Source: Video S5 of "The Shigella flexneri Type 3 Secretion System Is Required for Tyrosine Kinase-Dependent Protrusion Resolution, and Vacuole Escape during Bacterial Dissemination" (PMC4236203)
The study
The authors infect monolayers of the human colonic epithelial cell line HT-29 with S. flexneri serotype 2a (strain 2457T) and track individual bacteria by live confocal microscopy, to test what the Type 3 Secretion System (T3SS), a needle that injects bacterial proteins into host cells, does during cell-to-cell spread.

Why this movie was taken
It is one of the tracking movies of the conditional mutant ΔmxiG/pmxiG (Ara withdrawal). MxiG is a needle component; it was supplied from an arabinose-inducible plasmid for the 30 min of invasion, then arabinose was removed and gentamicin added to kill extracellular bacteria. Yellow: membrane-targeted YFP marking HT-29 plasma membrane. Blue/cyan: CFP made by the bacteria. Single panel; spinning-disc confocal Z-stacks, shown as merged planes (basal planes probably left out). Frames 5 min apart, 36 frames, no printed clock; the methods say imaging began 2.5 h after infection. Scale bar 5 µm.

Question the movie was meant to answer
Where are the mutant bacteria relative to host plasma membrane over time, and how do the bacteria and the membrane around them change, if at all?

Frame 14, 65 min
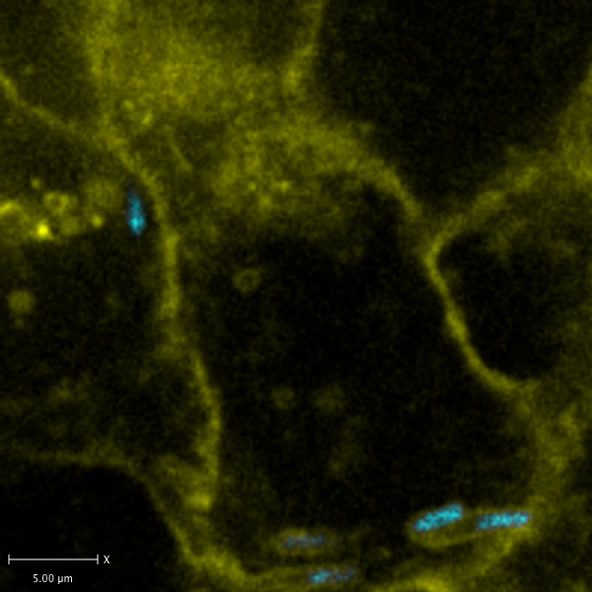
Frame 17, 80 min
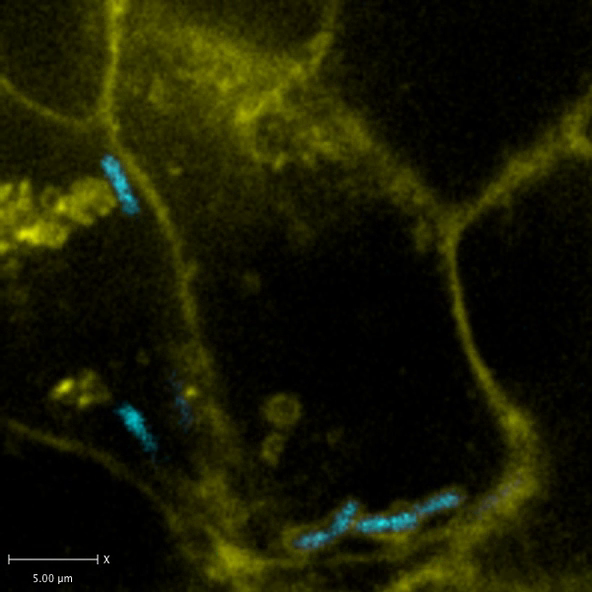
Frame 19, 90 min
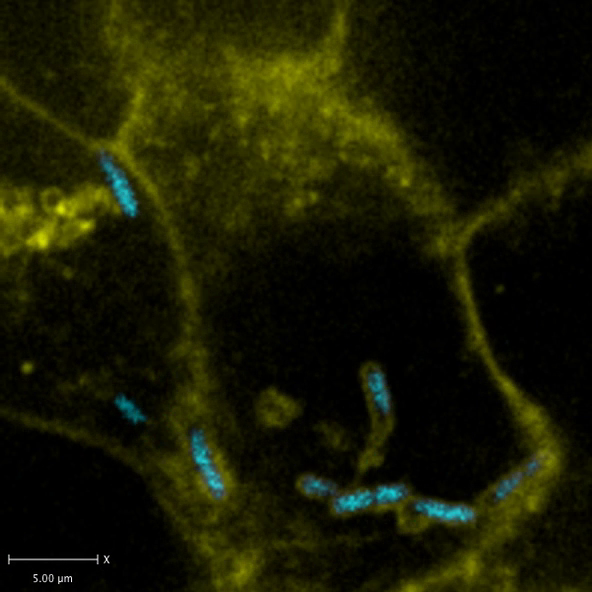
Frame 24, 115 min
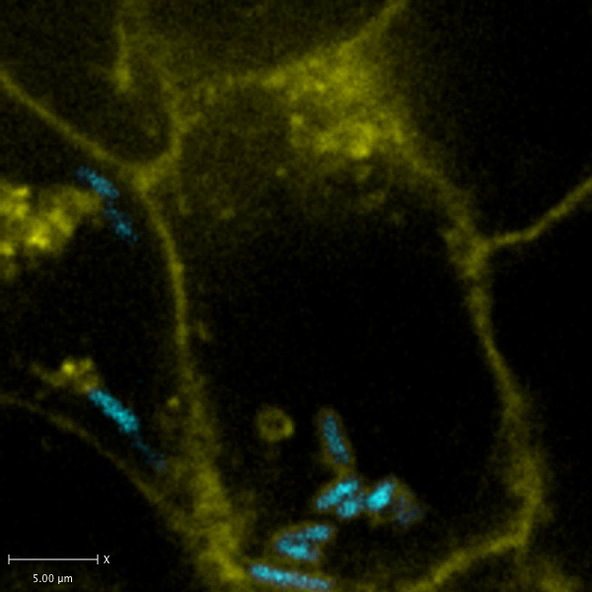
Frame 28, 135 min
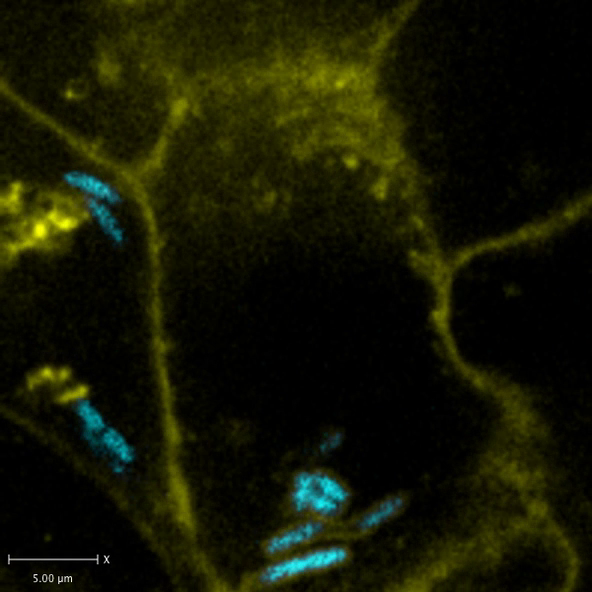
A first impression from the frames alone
The enclosed group drifts back toward the donor corner over about 80 min. Seen: at 55-65 min the leading enclosed rods lie near the central cell's far lower corner. By 80 min the chain reaches back toward the donor, and by 140 min the group sits close to the donor corner. The net return is of order 10 µm by eye, while the donor border moves much less. One faint rod still lies at the far corner at 85-90 min. Inference: beyond the single recoiling tube already noted, the protrusions as a whole may be slowly resorbed by membrane tension or by donor-side pull through uncut necks. A failure to sever would then leave bacteria being pulled back, as well as trapped. Folding of the chain, loss of the farthest rod from focus, and rods newly arriving near the donor could produce part of the shift.

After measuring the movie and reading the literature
Branched bacterial protrusion shortens, then stops before donor cell
In one movie, mutant Shigella pushed far into a neighbouring cell inside membrane tubes shift part of the way back and bunch up within about 50 minutes, then stay in the neighbour instead of returning to the cell they came from.

What cannot be tested comes first: this is one branched group in one movie, shown as merged planes, with no actin, tether or donor-specific membrane label. Cause is therefore open.

The mutant bacteria enter the central cell from the infected neighbour on its lower left inside tubes of host membrane, and by 50-60 min the leading rods are at the far lower corner. The first reader saw the group come back. It does, but for less time than described.

Under one fixed rule, the centre of the enclosed bacteria goes from 14.5 µm (50-60 min) to 7.6 µm (105-115 min) from the donor border; the farthest two rods' worth of pixels goes from 15.7 to 9.2 µm, and the far edge from 19.1 to 10.9 µm, with similar centroids at three thresholds. The recipient's opposite border moves the other way. Two rods, linked by inference across 5-min gaps, move inward about 3-5 µm at 60-75 min.

Several measurements limit this. If one starts at 60 min, when a rod appears near the donor, the centroid return is only about 5 µm; my earlier chain measure dropped that rod inconsistently and overstated one step. The group reaches out again at 85-95 min, and a lower-tube rod travels outward. A long rod joins on the near side by 120 min, the donor corner shifts about 2 µm toward the group, and the CFP area more than doubles. After 110 min there is no return at all: the distance stays at 7-9 µm, rising slightly, while the host border carries the group leftward.

So partial shortening is seen; slow resorption into the donor is not. The cluster stays rimmed by membrane outside the donor for over an hour. A thin strand from the donor corner is visible at 80-85 min and not from 95, yet compaction continues, so it is not shown to pull. I favour partial retraction and compaction of branched tubes in the recipient (about 65%), with composition or focus change the main rival (about 20%).

Single rods return to the donor in 2 of 4 other movies, one wild type and one mutant; I did not see this in the vacuole-forming S1 and S3. None contains a branched group, so nothing here says the partial return is typical of the mutant.

The paper reports retraction of single protrusions, times it, and describes this movie as branching then vacuole failure. Later work reports tethered protrusions retracting when PIK3C3 is inhibited and collapse in an ipgD mutant. What remains new is one measured partial return, a small extension of known behaviour.

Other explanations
(a) Composition or focus change as the whole explanation: about 20%. For: new rod joins near side by 120 min, CFP area more than doubles, the faint far rod vanishes after 90 min, possibly out of focus. Against: most of the inward shift at 60-80 min precedes the new rod, two linked rods move, and the farthest-pixel measure, insensitive to additions near the donor, also falls 15.7 to 9.2 µm. It cannot be excluded without Z-stacks and certainly contributes.
(b) Host-cell or image drift for 50-110 min: under 5%, as the recipient border moves the opposite way. After 110 min it is essentially all the displacement. From the corner rather than the border, about 2 µm is the corner's own approach.
(c) Sustained donor-side pull through uncut necks, the first reader's mechanism: about 10%. For: strand at 80-85 min; retraction in S2 and S4. Against: reversals, plateau with slight outward slope, no re-entry.
(d) Bacterial actin-based movement within tubes: about 5% as main cause; fits the outward lower-tube rod. No actin channel.

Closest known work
PMC4236203 (opened; source, nearest): same movie and strain; protrusion retraction with return, and branching then vacuole. Left as new: only the measured partial return and stop of one branched group.
PMC12165337 (opened at keyword passages): Shigella vacuole-like protrusions stay linked by a tether; with PIK3C3 inhibited, 25.3% form VLPs that fail to resolve and retract to the primary cell. This already publishes the first reader's mechanism (failed severing, then pull-back). Differs: here the group stops in the recipient and the strain is a T3SS mutant.
PMC8853559 (opened at keyword passages): ΔipgD protrusions fail to become VLPs and collapse to the donor. Branching not mentioned in the passages read.
PMC4786538 (opened at keyword passages): review; tether disappears gradually before vacuole formation.
PMC12421892 (opened at keyword passages): Listeria; its 'collapse' is donor-membrane rupture, a different event.

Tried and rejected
Phase correlation as host reference: full frame and crop disagreed, so local border ridges were used. A check's hand exclusions were inconsistent between 75 and 80 min and are replaced by a check's fixed rule. Donor corner ridge below y=540 too noisy after about 120 min. Positive control for blob positions: they recover visible retraction in S2 (470,203 to 407,331 to 369,382) and S4 (173,216 to 390,240). A link between strand loss and the halt was looked for; compaction continued after the strand faded, so it is not claimed.

